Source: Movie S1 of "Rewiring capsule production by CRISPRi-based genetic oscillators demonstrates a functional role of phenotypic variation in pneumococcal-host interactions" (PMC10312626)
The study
The authors build synthetic gene circuits from dCas9 and extended sgRNAs in Streptococcus pneumoniae D39V, and use them to control capsule production and test its role in traits linked to infection.

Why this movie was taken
To follow the circuit in living, growing cells. The strain (CRISPRlator, VL3757) carries three sgRNA cassettes in a ring, each repressing another, and three reporters, each repressed by one sgRNA: mScarlet-I (red), mNeonGreen (green) and mTurquoise2 (blue). Capsule regulation is native. Cells grow at 34°C in C+Y medium in a mother machine, with channels 1.7 µm wide fed by flowing medium. Images were taken every 5 min; whether every time point is shown is not stated. The view appears to be a fluorescence overlay; its exact display colours are not stated. No clock or scale bar is visible in the supplied frames.

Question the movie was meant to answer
How does expression of the fluorescent reporters behave over time in individual cells and their descendants?

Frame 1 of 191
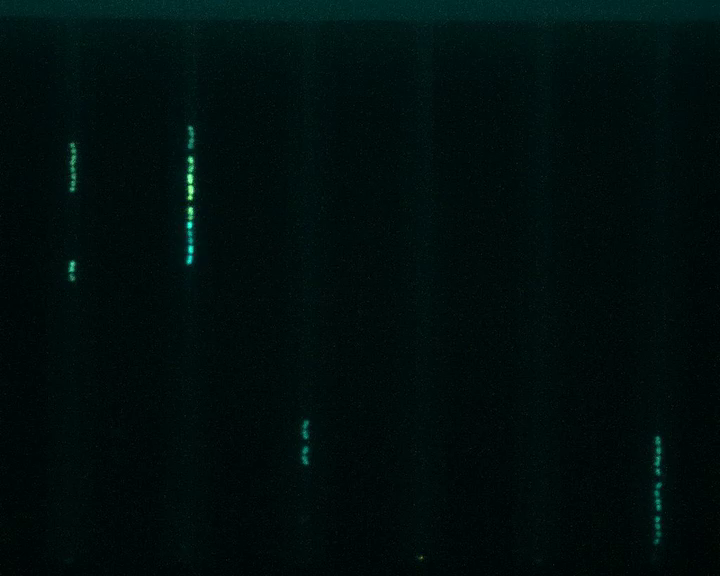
Each pneumococcus carries a three-member CRISPR interference ring: dCas9, guided by one sgRNA, blocks transcription of the next sgRNA cassette, and the last blocks the first. Delay around such a loop can make the three states take turns, as in protein-based repressilators and in the original E. coli CRISPRlator (PMC7265303). Each reporter (mScarlet-I, mNeonGreen, mTurquoise2) is repressed by one sgRNA, so its brightness reports, with a lag, release from that guide. Fluorescent proteins are usually stable, so a shut-off reporter probably fades mainly as growth and division dilute it. Flowing medium feeds the narrow channels and should sustain growth, so the experiment can ask whether cells oscillate and whether descendants inherit their mother's phase.

At the start, a few short chains, many visibly paired like diplococci, occupy four of the six channels; the others hold no clearly fluorescent cells. The cells do not share one circuit state. In the second channel, cells rich in both mNeonGreen and mTurquoise2 adjoin cells with almost only mTurquoise2 deeper in the channel. The first channel's cells hold a dimmer mixture, while the third and last channels are mainly mTurquoise2 with a little mNeonGreen. Mixed cells may be switching, carrying leftover reporter, or incompletely repressed. mScarlet-I is not evident as a dominant state. One frame cannot show oscillation, and neighbours need not be sisters.

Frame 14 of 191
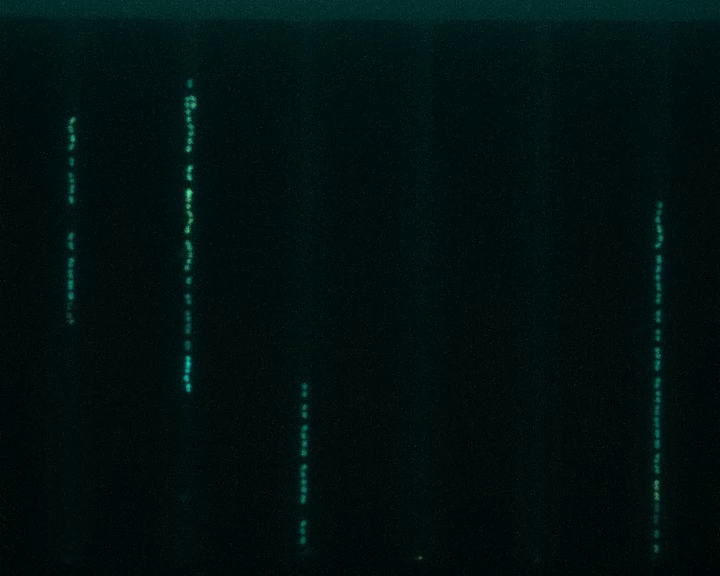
The pneumococci are growing and dividing faster than the circuit is completing any visible turn. In the last channel the occupied length roughly triples, which would mean a doubling time near 40 min if every 5-min frame is shown. The second channel's cells rich in both mNeonGreen and mTurquoise2 spread into a lineage two to three times longer. Their mNeonGreen falls about threefold, as a shut-off reporter diluted among descendants would. Their mTurquoise2 falls only about 1.6-fold, so it is probably still being made, and the lineage drifts toward mTurquoise2.

The deepest mTurquoise2-rich cells in that channel separate early, then multiply while staying brighter than their neighbours. Their descendants thus keep a distinct state, through continued synthesis, inherited protein or both. Growing neighbours later refill the gap.

Near the end, a few cells deep in the last channel become relatively mNeonGreen-rich beside dimmer ones, so related cells may be drifting apart. The deepest cells of the first channel fade in both reporters, from switching or perhaps damage. No lineage shows a clear mScarlet-I phase yet.

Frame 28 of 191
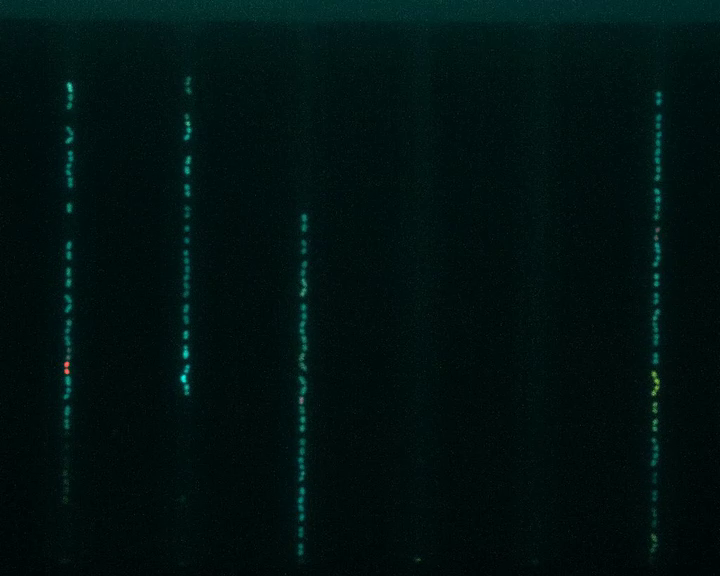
Individual pneumococci are now leaving the shared mixed state, which suggests that their circuits turn on separate schedules. In the first channel, one spot that becomes a touching pair, probably sisters, brightens steadily in mScarlet-I over about six frames. Its mTurquoise2 falls by roughly a third, until mScarlet-I modestly exceeds it; adjacent cells stay mixed. A gradual rise over leftover mTurquoise2 fits a guide losing control of that promoter. Fainter mScarlet-I in single cells of the third and last channels suggests early derepression.

In the last channel, the few mNeonGreen-rich cells have multiplied into a contiguous patch low in mTurquoise2, carried toward the opening by growth behind them. Continued synthesis probably offsets dilution there, so relatives appear to share a phase.

The second channel becomes more mTurquoise2-rich without lengthening, so loss of mNeonGreen-rich cells at the open end probably contributes alongside dilution. In the first channel, the deep group slides abruptly toward the closed end in one frame, a slip rather than growth. Its faint deepest cells then form a longer chain, making repression with dilution likelier than the damage I suggested. No lineage has completed a cycle.

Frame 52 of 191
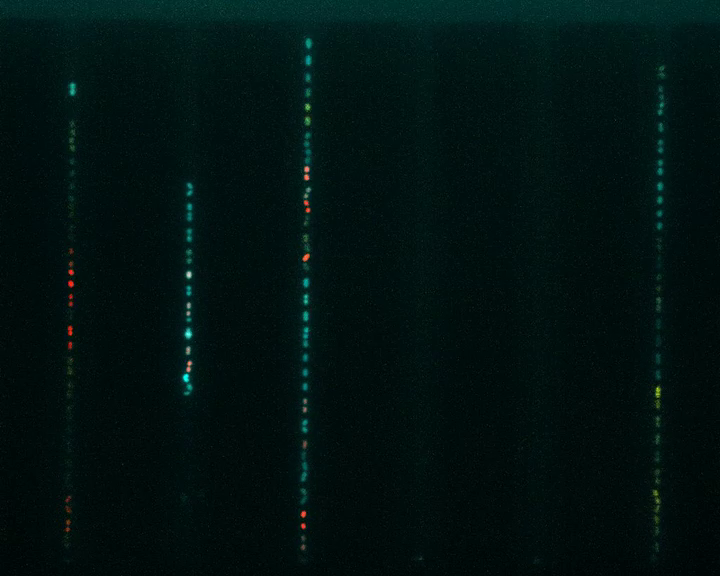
Many pneumococci now enter an mScarlet-I phase, on lineage-specific schedules. The first channel's mScarlet-I pair divides into a short, gradually dimmer lineage that is carried toward the opening and lost. Behind it, the chain low in mNeonGreen and mTurquoise2 grows and then separately lights up with mScarlet-I. These cells look nearly pure, probably because growth had already diluted the older reporters.

In the second channel, several cells gain mScarlet-I while still mTurquoise2-rich, so the mixture probably reflects new synthesis over leftover protein. The front of that chain disappears at the opening within one frame, so its shortening is shedding. The deepest bright cells there barely advance; slow growth, with little dilution, may help keep them bright. The third channel's mScarlet-I clusters, separated by mTurquoise2-rich cells, show phases drifting apart.

In the last channel, the mNeonGreen patch brightens before it leaves, and deeper cells, mostly dim in mTurquoise2, become mNeonGreen-rich. These successive phases fit a turning ring, but no lineage yet visibly completes a cycle.

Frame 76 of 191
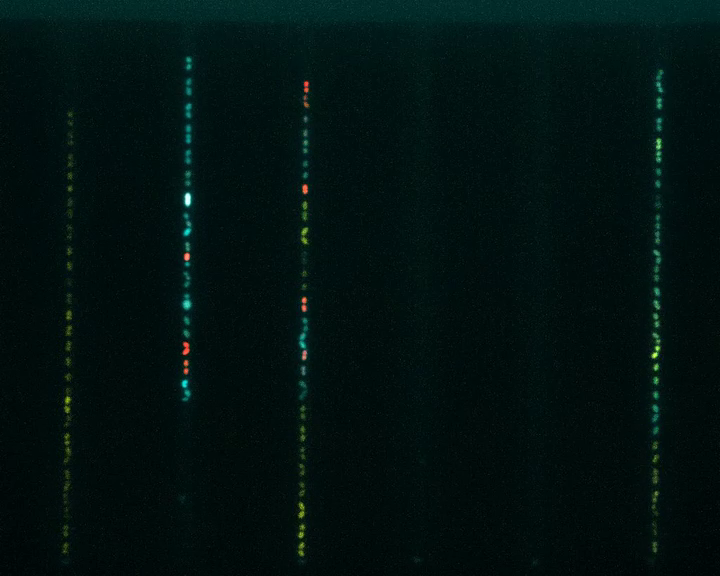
The pneumococcal ring is now showing its direction: mTurquoise2, then mScarlet-I, then mNeonGreen, then mTurquoise2 again. In the deep third channel, mScarlet-I cells dim while mNeonGreen comes to dominate, and the first channel's chain makes the same change. One mScarlet-I pair in the third channel fades almost threefold while the chain behind it lengthens only about 1.3-fold. Growth dilution alone therefore cannot explain the loss; bleaching, protein turnover or a display cut-off may add to it. In the last channel, mNeonGreen-rich relatives gain mTurquoise2. Each handover probably occurs as one guide falls and another rises, with blended colours where new reporter builds over leftover protein. These steps are pieced together across lineages, so I still cannot confirm a full cycle in one.

The second channel's chain lags. It lengthens only about 1.7-fold without evident loss at the opening, some bright mixed cells hardly divide, and other deep cells are only now becoming mScarlet-I-dominant. Slow growth would slow dilution of reporters and of guides. It might also slow release of bound dCas9, although whether replication strips dCas9 from DNA is disputed (PMC6685946). Local stress could contribute.

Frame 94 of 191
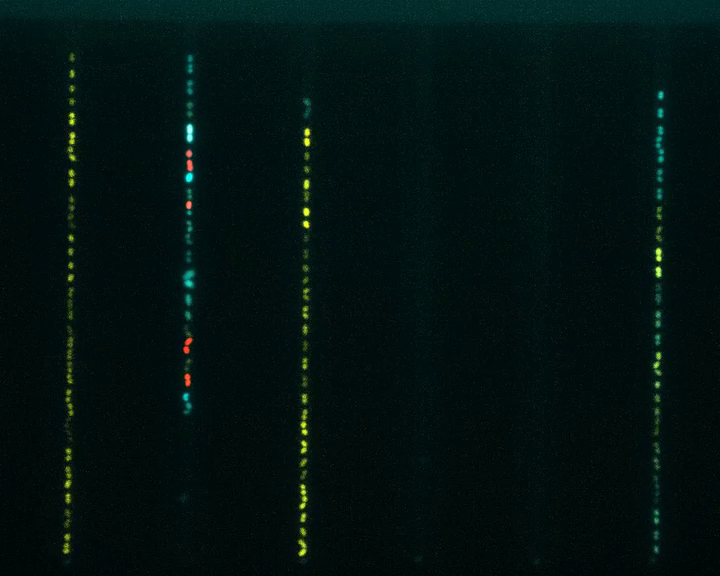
The pneumococci in the first and third channels are deep in the mNeonGreen phase, while the last channel is handing over to mTurquoise2. The first channel's chain brightens in mNeonGreen despite dividing and losing cells at the opening, so synthesis must be outpacing dilution. In the third channel, the patchwork of states disappears mainly because descendants of the deep mNeonGreen-rich cells push the mScarlet-I and mixed cells out. Relatives share a phase, so descent as much as switching sets a channel's apparent uniformity. Their uneven brightness may reflect small lags in release or differences in growth.

In the last channel, the deepest mNeonGreen-rich lineage gains mTurquoise2, while a few relatives nearer the opening stay mNeonGreen-bright. This lineage supports the last step of the proposed order, though not yet a full cycle.

The second channel still lags, with the chain behind its brightest cells lengthening only about 1.4-fold. Even there, a mixed cell between two very bright ones becomes mScarlet-I-dominant, so slow growth probably delays the ring without stopping it.

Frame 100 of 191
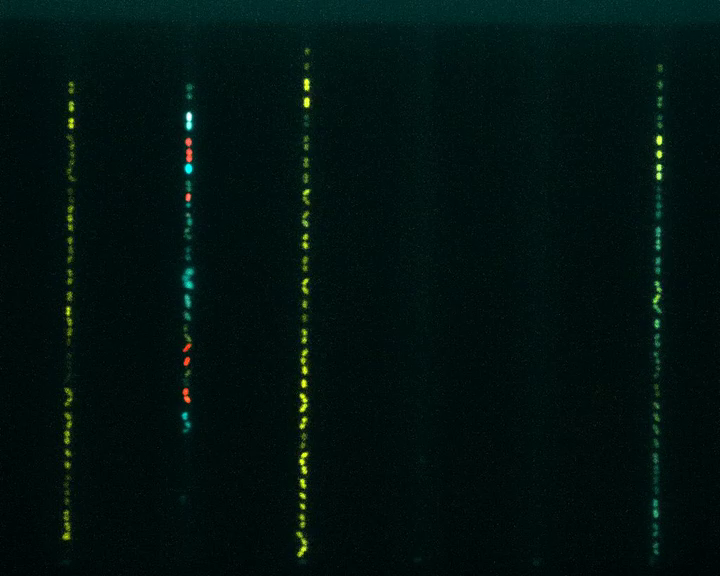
The ring advances little in this short interval, so most visible change comes from growth carrying cells out. The first and third channels remain in the mNeonGreen phase. Landmark cells there show the chains behind them lengthening about 1.4-fold, enough to dilute a silent, stable reporter to roughly 70%. The deep cells in both channels nevertheless hold their brightness, or brighten slightly in the third, so mNeonGreen synthesis is probably continuing.

In the last channel, the leading mTurquoise2-rich cells are lost at the opening, yet deeper mNeonGreen-rich relatives shift modestly toward mTurquoise2. That supports the handover continuing within the lineage.

In the second channel, the group containing the brightest cells hardly lengthens, while the deepest mScarlet-I-containing segment grows about 1.2-fold. The bright cells lie closer to fresh medium, so nutrient shortage seems an unlikely cause. An intrinsic defect or heavy reporter load is possible. Their nearly unchanged states fit slow growth holding back both dilution and the ring.

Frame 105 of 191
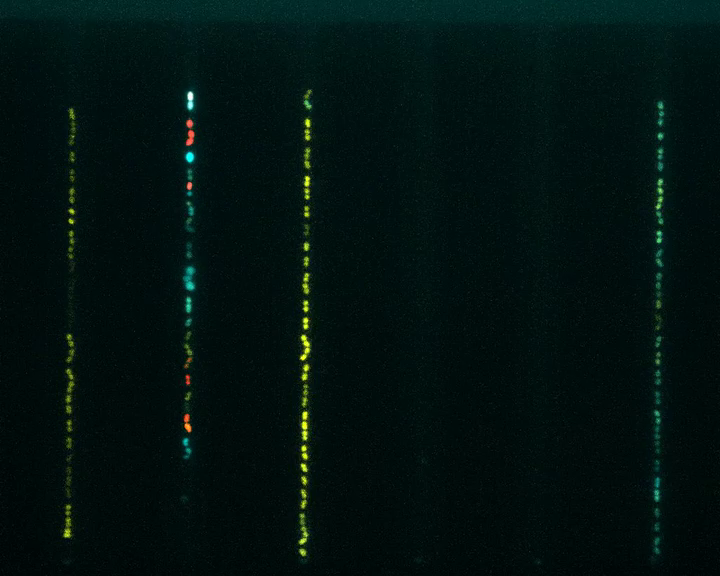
The ring advances modestly, most clearly in the lagging second channel. There the deepest mScarlet-I pair gains mNeonGreen while keeping mScarlet-I, so the new guide balance has probably released mNeonGreen before growth could dilute the older protein. A nearby mScarlet-I cell instead splits into two dimmer halves whose summed mScarlet-I is only about a third of the original. The segment lengthens about 1.2-fold, mostly in one sudden step into the vacant closed end, a slip rather than growth. Dilution therefore cannot account for this loss; bleaching, turnover or leakage from a damaged cell could. The brightest cells near the opening again barely change, so growth and phase still differ within one channel.

In the third channel, one pair shifts toward mTurquoise2 as it nears the opening, while its neighbours stay mNeonGreen-bright, possibly an early handover. In the first channel, the dim segment spreads and many deeper cells weaken slightly in mNeonGreen, so dilution may be starting to outpace synthesis.

In the last channel, the mNeonGreen-bright holdouts are lost at the opening. That makes the channel look more uniform, but deeper relatives also continue shifting toward mTurquoise2.

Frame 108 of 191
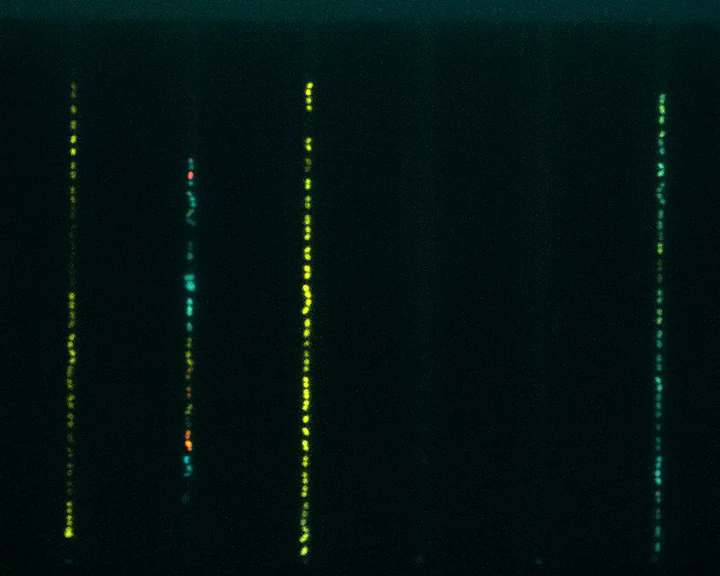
The main change is the loss of the second channel's stalled, brightest pneumococci, and this is shedding, not a turn of the circuit. The mixed pair goes first. Next the mScarlet-I-rich trio and the strong mTurquoise2 cell pull away from the cells behind, which barely move, and disappear. A break in the chain with flow sweeping the fragment out probably explains this better than pushing by growth. Their slow-growth state leaves no visible descendants behind.

The remaining chain lengthens only about 1.1-fold, mainly toward the vacant closed end. Even so, the next deep mScarlet-I cell follows the first: it splits into two halves and their combined mScarlet-I falls nearly threefold. Division shares protein out but does not destroy it, so bleaching, turnover or leakage must add to dilution. The deepest mScarlet-I pair keeps its added mNeonGreen, and mNeonGreen across the segment keeps rising.

The deep cells of the third channel lengthen about 1.2-fold yet stay mNeonGreen-bright, so synthesis probably still matches dilution. Its mTurquoise2-shifted pair is lost, leaving that possible early handover unresolved. The last channel stays in its mixed handover state.

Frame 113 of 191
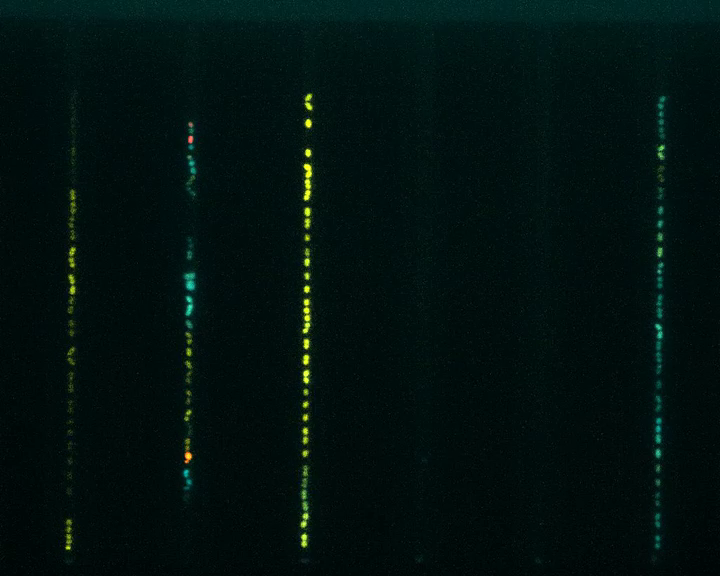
Several pneumococcal lineages are leaving the mNeonGreen phase at different rates. In the first channel, the chain behind a bright landmark group lengthens roughly 1.4-fold and most of it dims markedly. Dilution now clearly outpaces synthesis, as suspected earlier, so a guide has probably regained control of the mNeonGreen promoter. Four cells beside the closed end are the exception: they neither lengthen nor dim. mTurquoise2 has not visibly risen there. The third channel grows about as much but stays bright nearer the opening, so growth alone does not set phase. A segment just ahead of its deepest cells becomes dimmer and shifts toward mTurquoise2, perhaps an early handover.

The second channel shows both preceding steps. Its leading mTurquoise2-rich cell gradually gains mScarlet-I, while deeper mScarlet-I cells become mNeonGreen-dominant. That segment lengthens only about 1.2-fold while its total mNeonGreen rises about 1.5-fold, so synthesis is real. The upper cells' mScarlet-I nearly vanishes meanwhile, faster than dilution allows, so the switch reflects rapid mScarlet-I loss as well as new mNeonGreen. The bright mTurquoise2 cells midway hardly change.

In the last channel, growth carries out mixed cells and leaves a more uniformly mTurquoise2-rich chain.

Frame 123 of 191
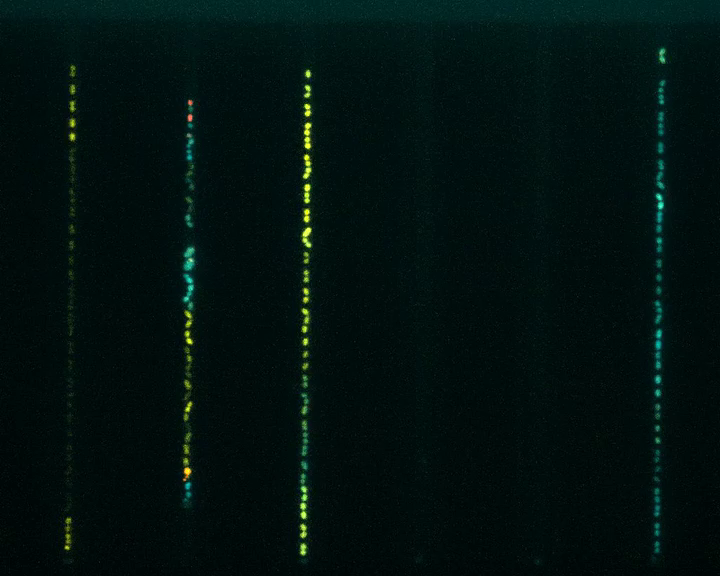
Growth is carrying the mNeonGreen handover forward, and where growth stalls the old state persists. In the first channel, the dimming chain nearly doubles in length behind its bright landmark group and becomes very faint. Its guide probably now holds the mNeonGreen promoter shut, while mTurquoise2 still has not clearly risen. The deepest few cells neither lengthen appreciably nor fade, so lack of dilution probably preserves their mNeonGreen, though continued synthesis could contribute.

The third channel's deep chain grows about 1.8-fold. A shifted segment there lengthens into a lineage of mixed, more mTurquoise2-rich cells, strengthening the early handover suspected before, while its flanking relatives stay mNeonGreen-dominant.

In the second channel, the former mScarlet-I segment brightens in mNeonGreen despite lengthening about 1.3-fold, so new synthesis must contribute. Its strongest mScarlet-I cell also shifts toward mNeonGreen.

The last channel's chain grows about 1.5-fold and remains mTurquoise2-rich, implying continued synthesis, with no mScarlet-I yet to complete its cycle.

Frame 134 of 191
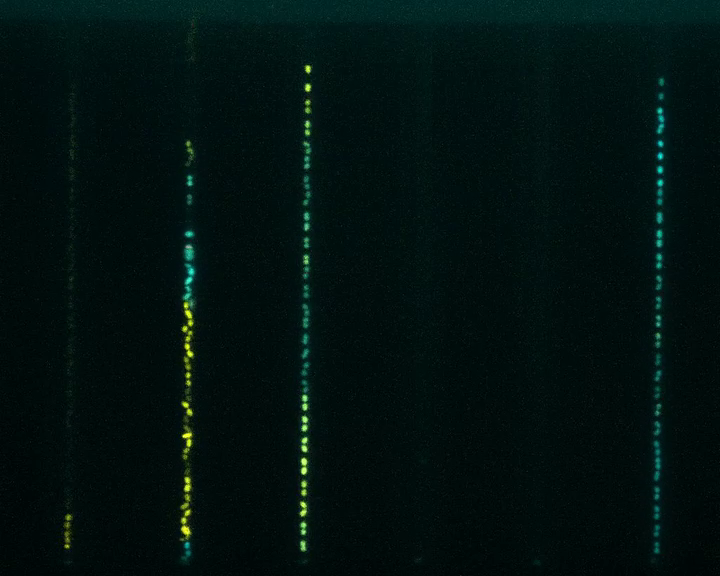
The ring has advanced furthest in the third channel, where relatives now straddle the mNeonGreen-to-mTurquoise2 handover. The shifted segment and the segment behind it both lengthen slightly more than twofold. One loses most of its mNeonGreen, while the other stays bright in mNeonGreen but also gains mTurquoise2 to nearly the same displayed level. Promoter activity, not growth alone, must separate them, and the deeper segment has entered the handover too.

In the first channel, the bright landmark group is lost at the opening, and the growing chain behind it fades almost to background. Its mTurquoise2 does not rise, so no next phase is visible. The non-lengthening deepest cells lose at most about a third of their mNeonGreen, again consistent with stable protein left undiluted.

The second channel's mNeonGreen segment lengthens about 1.4-fold, mostly in one frame when the chain slides and straightens into the vacant closed end. Its total mNeonGreen more than doubles, so synthesis continues, and its last strong mScarlet-I cell completes the shift. Its leading mScarlet-I cells are lost at the opening near the end.

The last channel remains mTurquoise2-rich, still without mScarlet-I to close a cycle.

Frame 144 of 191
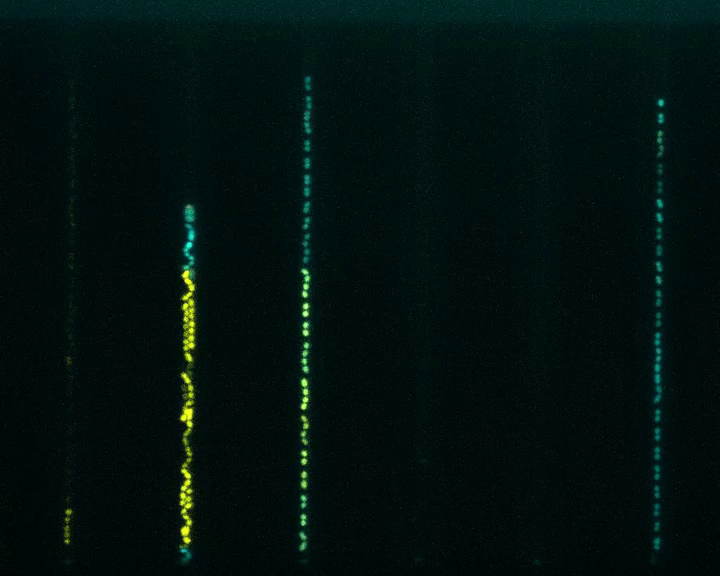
The second channel's pneumococci keep making mNeonGreen while packing two abreast behind the stalled mTurquoise2-rich group, which is nudged only slightly toward the opening. Their segment lengthens only about 1.2-fold, but cell numbers rise more than that, and total mNeonGreen rises about 1.8-fold. Length alone therefore understates growth here now, and the lag need not mean equally slow division throughout. The detached cells ahead are lost.

In the third channel, the deep segment lengthens about 1.8-fold and its handover advances. mTurquoise2 holds steady or rises slightly despite that growth, while mNeonGreen in the deepest cells falls a little more than twofold, about what dilution alone would cause. mNeonGreen synthesis there has probably nearly stopped; cells nearer the border remain brighter in it. The sharp border with relatives closer to the opening persists as it is carried outward, so each state is passed on through division.

In the last channel, a mixed landmark cell shows the chain behind it growing nearly twofold without clearly losing mTurquoise2, implying continued synthesis. The first channel's long chain remains almost dark, with no mTurquoise2 rise, and its non-growing deepest cells hold their mNeonGreen. No lineage shows a new mScarlet-I phase.

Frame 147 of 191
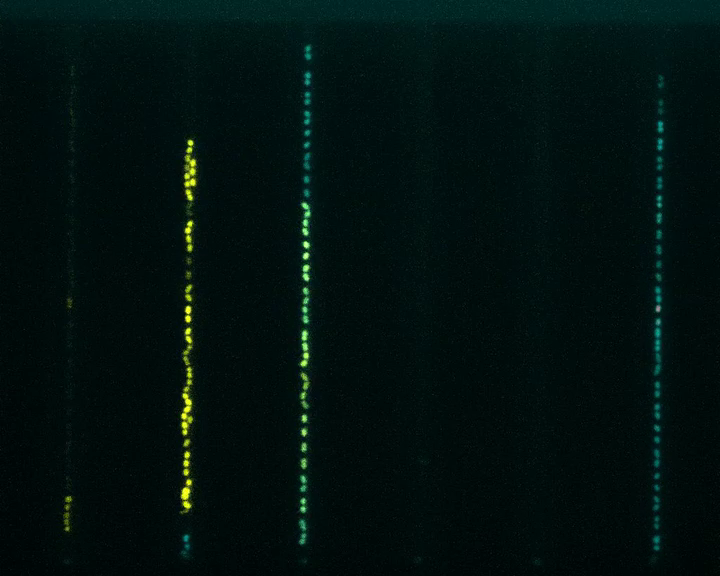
The second channel's pneumococci have broken their jam. The stalled mTurquoise2-rich group moves toward the opening, then disappears along with some mNeonGreen-rich cells just behind it. The surviving chain promptly extends about 1.3-fold in one frame and mostly resumes single file, too abruptly for growth alone. Crowding had therefore hidden growth, as the two-abreast packing suggested, and the stalled group probably acted as a plug. Straightened out, the chain shows dim pairs among bright mNeonGreen cells, so phase or synthesis varies even there. A gap also opens behind it, leaving a few mTurquoise2-rich cells at the closed end.

In the last channel, one mTurquoise2-rich cell gains mScarlet-I and brightens over two frames. This fits early derepression over leftover mTurquoise2 and could begin this lineage's next phase, but a single cell could also reflect damage.

The first channel's dark chain lengthens about 1.3-fold behind a faint landmark cell, so its darkness is not growth arrest. The third channel's border between states persists as its deep chain grows about 1.2-fold.

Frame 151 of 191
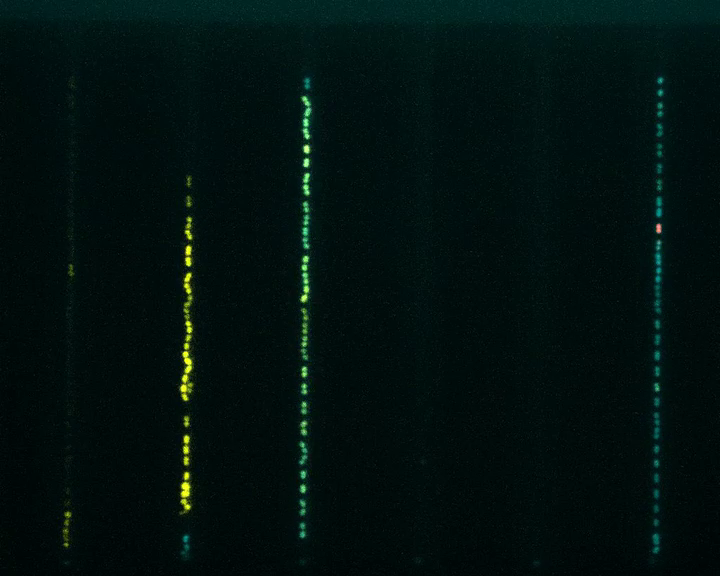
The last channel's lineage is starting the ring's next phase in one place. The cell that had begun gaining mScarlet-I brightens steadily into a doublet whose mScarlet-I now roughly matches its mTurquoise2, which falls meanwhile. The chain behind it lengthens about 1.3-fold. Its neighbour behind carries only weak, unrising mScarlet-I, and the other mTurquoise2-rich cells stay unchanged. The sustained rise and apparent division make the damage I suggested less likely. Its guide has probably lost hold early, so even neighbouring relatives keep separate timing. With the earlier mNeonGreen-to-mTurquoise2 handover, this channel now shows all three phases in order, though only a return to mNeonGreen would close the cycle.

In the third channel, growth of about 1.3-fold pushes out most of the leading mTurquoise2-rich cells. Some mNeonGreen-rich relatives behind shift modestly toward mTurquoise2, so the handover is patchy there too.

The second channel loses its leading mNeonGreen-rich group abruptly, probably by detachment, but the rest grows about 1.3-fold and stays mostly bright. The first channel's nearly dark chain also grows, while its non-lengthening mNeonGreen cells only shift back and forth near the closed end.

